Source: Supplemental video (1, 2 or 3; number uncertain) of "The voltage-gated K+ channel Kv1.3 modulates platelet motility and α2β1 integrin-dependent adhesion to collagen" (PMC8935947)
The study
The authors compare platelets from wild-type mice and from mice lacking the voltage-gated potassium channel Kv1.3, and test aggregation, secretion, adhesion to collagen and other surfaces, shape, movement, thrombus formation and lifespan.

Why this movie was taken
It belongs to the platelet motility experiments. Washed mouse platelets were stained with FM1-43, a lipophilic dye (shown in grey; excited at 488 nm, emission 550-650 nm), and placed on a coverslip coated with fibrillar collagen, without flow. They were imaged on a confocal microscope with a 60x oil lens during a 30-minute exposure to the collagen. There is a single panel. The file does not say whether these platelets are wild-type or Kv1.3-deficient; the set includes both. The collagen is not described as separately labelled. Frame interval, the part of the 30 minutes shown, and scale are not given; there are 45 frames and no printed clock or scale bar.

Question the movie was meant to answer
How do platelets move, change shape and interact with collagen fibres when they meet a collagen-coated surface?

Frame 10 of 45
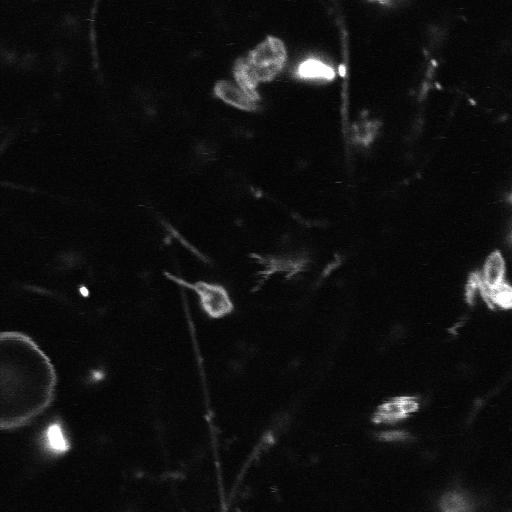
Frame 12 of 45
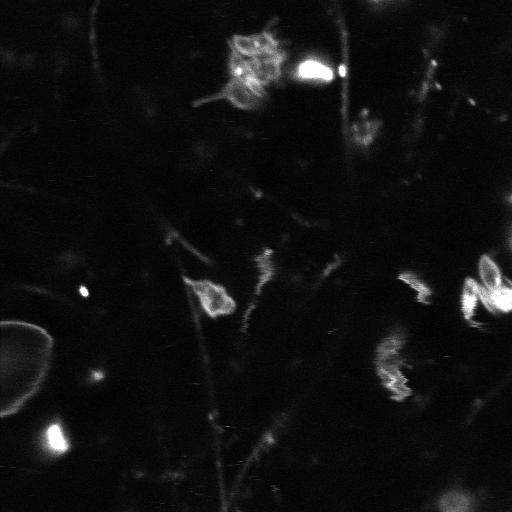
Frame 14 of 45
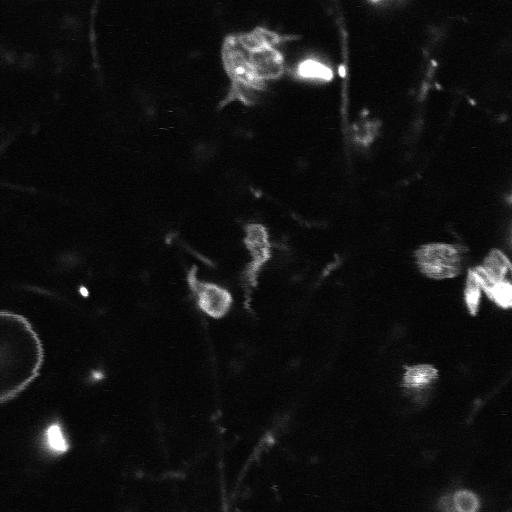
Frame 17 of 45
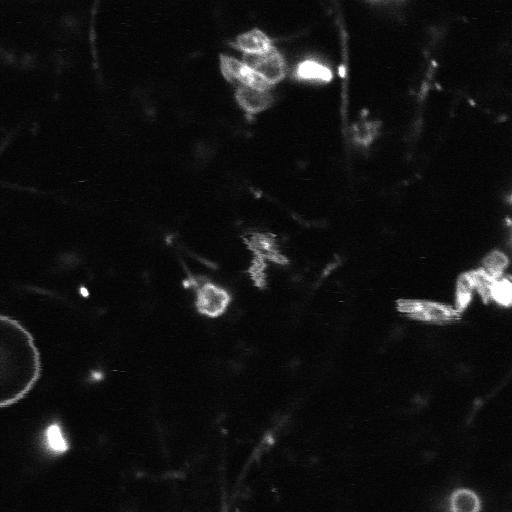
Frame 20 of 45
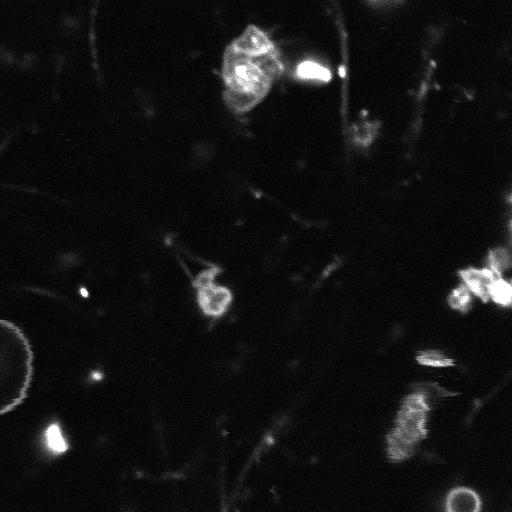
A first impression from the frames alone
One nearly stationary platelet kinks a collagen fibre and holds it while changing shape. Seen: after a thin process reaches the long fibre, the fibre's middle bows toward the cell, leaves its original course by about frame 18, and never returns. Distant fibres and the lower end stay nearly fixed. The process becomes a taper, bead, lobe and then corners without losing the displacement. Known: platelets kink fibrin through actomyosin-driven protrusions. Inference: this cell reels in collagen and then locks the slack, so holding is separable from the shape of the protrusion. A purely tensile hold should relax when the cell rounds; the fibre does not visibly relax.

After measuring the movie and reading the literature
A platelet pulls a collagen fibre and holds
In this one cell, a platelet throws a thin arm across a collagen fibre, drags the fibre towards itself over about nine frames and keeps it displaced to the end of the movie while its own body swells and rounds up.

What cannot be tested comes first: there is no contraction inhibitor, receptor block, fibre cut or 3D stack, and only one platelet's pull could be followed (1 of 1; 1 of 3 cell-beside-fibre sites). Cause and 'locking' are therefore inference.

What is seen is clear. A platelet settles beside a long collagen fibre at frame 3 and, over frames 5-9, grows a thin arm across it. While the arm is only touching, the fibre does not move (row 330: 185.7 +/- 0.2 px). At frame 10 the arm begins to shorten, and the fibre jumps toward the cell and keeps coming until about frame 18, by some 26 px at row 330. The shift fades to about 2 px near the lower crossing. Neighbouring fibres stay within about 1 px. In the median of frames 37-45 a faint line still runs along the new course, 18-22 px from the original. The reader's observation stands.

Several measurements limit it. The segment near the cell loses focus, so the fibre is probably lifted as well as drawn sideways. The far lower stretch creeps back by 2-3 px, half to all of its own displacement. Late positions near the cell at row 330 are mixed with a platelet spike, so I no longer use them. The fibre may also give by about 1 px as the cell swells (r=-0.67 over 18 autocorrelated frames).

The interpretation is only half supported. Filopodial pulling followed by persistent attachment is the best account. That the cell 'locks the slack' is not shown: attached horns or corners remain on the fibre throughout, and the cell centre hardly moves. A fibre stuck to a stationary cell would stay put under tension, after plastic bending, or slack.

In the companion movies SM0597 shows fibres rearranged beside clustered platelets, and SM0610 nearly none. This fits the authors' wild-type versus knockout description, but the match of file to video is inferred, and neither shows a scorable single-cell hold.

The source paper states in words that wild-type platelets extend filopodia and pull collagen fibres to adhere firmly; Figure 4 plots only trajectories. For fibrin, PMC5668372 describes the same sequence and says platelets do not release displaced fibres. Ballooning on collagen is itself established. What remains is a single-cell case of the fibre staying displaced through balloon-like rounding on collagen: a modest extension, worth following only if contraction is blocked after capture.

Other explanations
1. Stage drift or focus change alone: neighbouring fibres stay within about 1 px and onset is abrupt and local. Under 2%. 
2. The fibre only left the plane and the line to the cell is a protrusion: it did dim, but lateral motion is tracked at good contrast in frames 10-15, the beads at y about 420-435 move with it, and the lower line is still visible at its new course in frames 37-45. Under 5% as a full account; a vertical component is about 80% likely, inferred without 3D. 
3. Flow or a bump by the nearby mobile platelet: the displacement is monotonic, persistent and centred on the attached cell. About 2%. 
4. Passive adhesion of a slack fibre without contraction: motion coincides with arm shortening, but no inhibitor was used. About 8%. 
5. Plastic bending or slippage, with no force needed later: cannot be separated from a sustained hold; about 35% as the reason for no recoil near the cell.

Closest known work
Nearest: PMC5668372 (opened in passages), platelets on fibrin. Same: fibre still until the filopodium contracts, then kinks and moves to the cell; transverse pulling across a gap; 'platelets do not release the displaced fibers, rather remaining attached'. Different: fibrin not collagen; swelling or rounding of the holding cell not mentioned in those passages. 
PMC8935947 (source, opened in passages): same pull on collagen, in words only. 
PMC5459805 (opened in passages): ballooning of platelets on collagen-coated surfaces is established; the pulling keywords found nothing. 
PMC10877441 (opened in passages): myosin IIA inhibition abolishes traction on fibrinogen microposts without affecting spreading or procoagulant formation; force is separated from shape, but not on collagen fibres. 
PMC6012506, PMC7281675, PMC7998474: opened by keyword, no collagen-fibre pulling found. 
Left as new: only that, in one cell, the captured collagen fibre stays displaced while the cell becomes balloon-like.

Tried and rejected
2D bead tracking crashed on the controls and its 'hinge' window slid on to the platelet; replaced by row tracking. Fixed-window displacements in a check saturate at +21 px and were not used for size. Single-frame rows 345 and 405 after frame 17 have contrast near 1-3; row 435 locks on to a second bead; none used. Late row 330 rejected as contaminated by a platelet spike, and rows 365-373 as an unrelated blob at x=228. An apparent shift of the top fibre at row 130 is the tracker jumping to a blob. Block correlations of SM0597 and SM0610 are confounded by platelet clusters. No micrometres or minutes: no scale or clock.

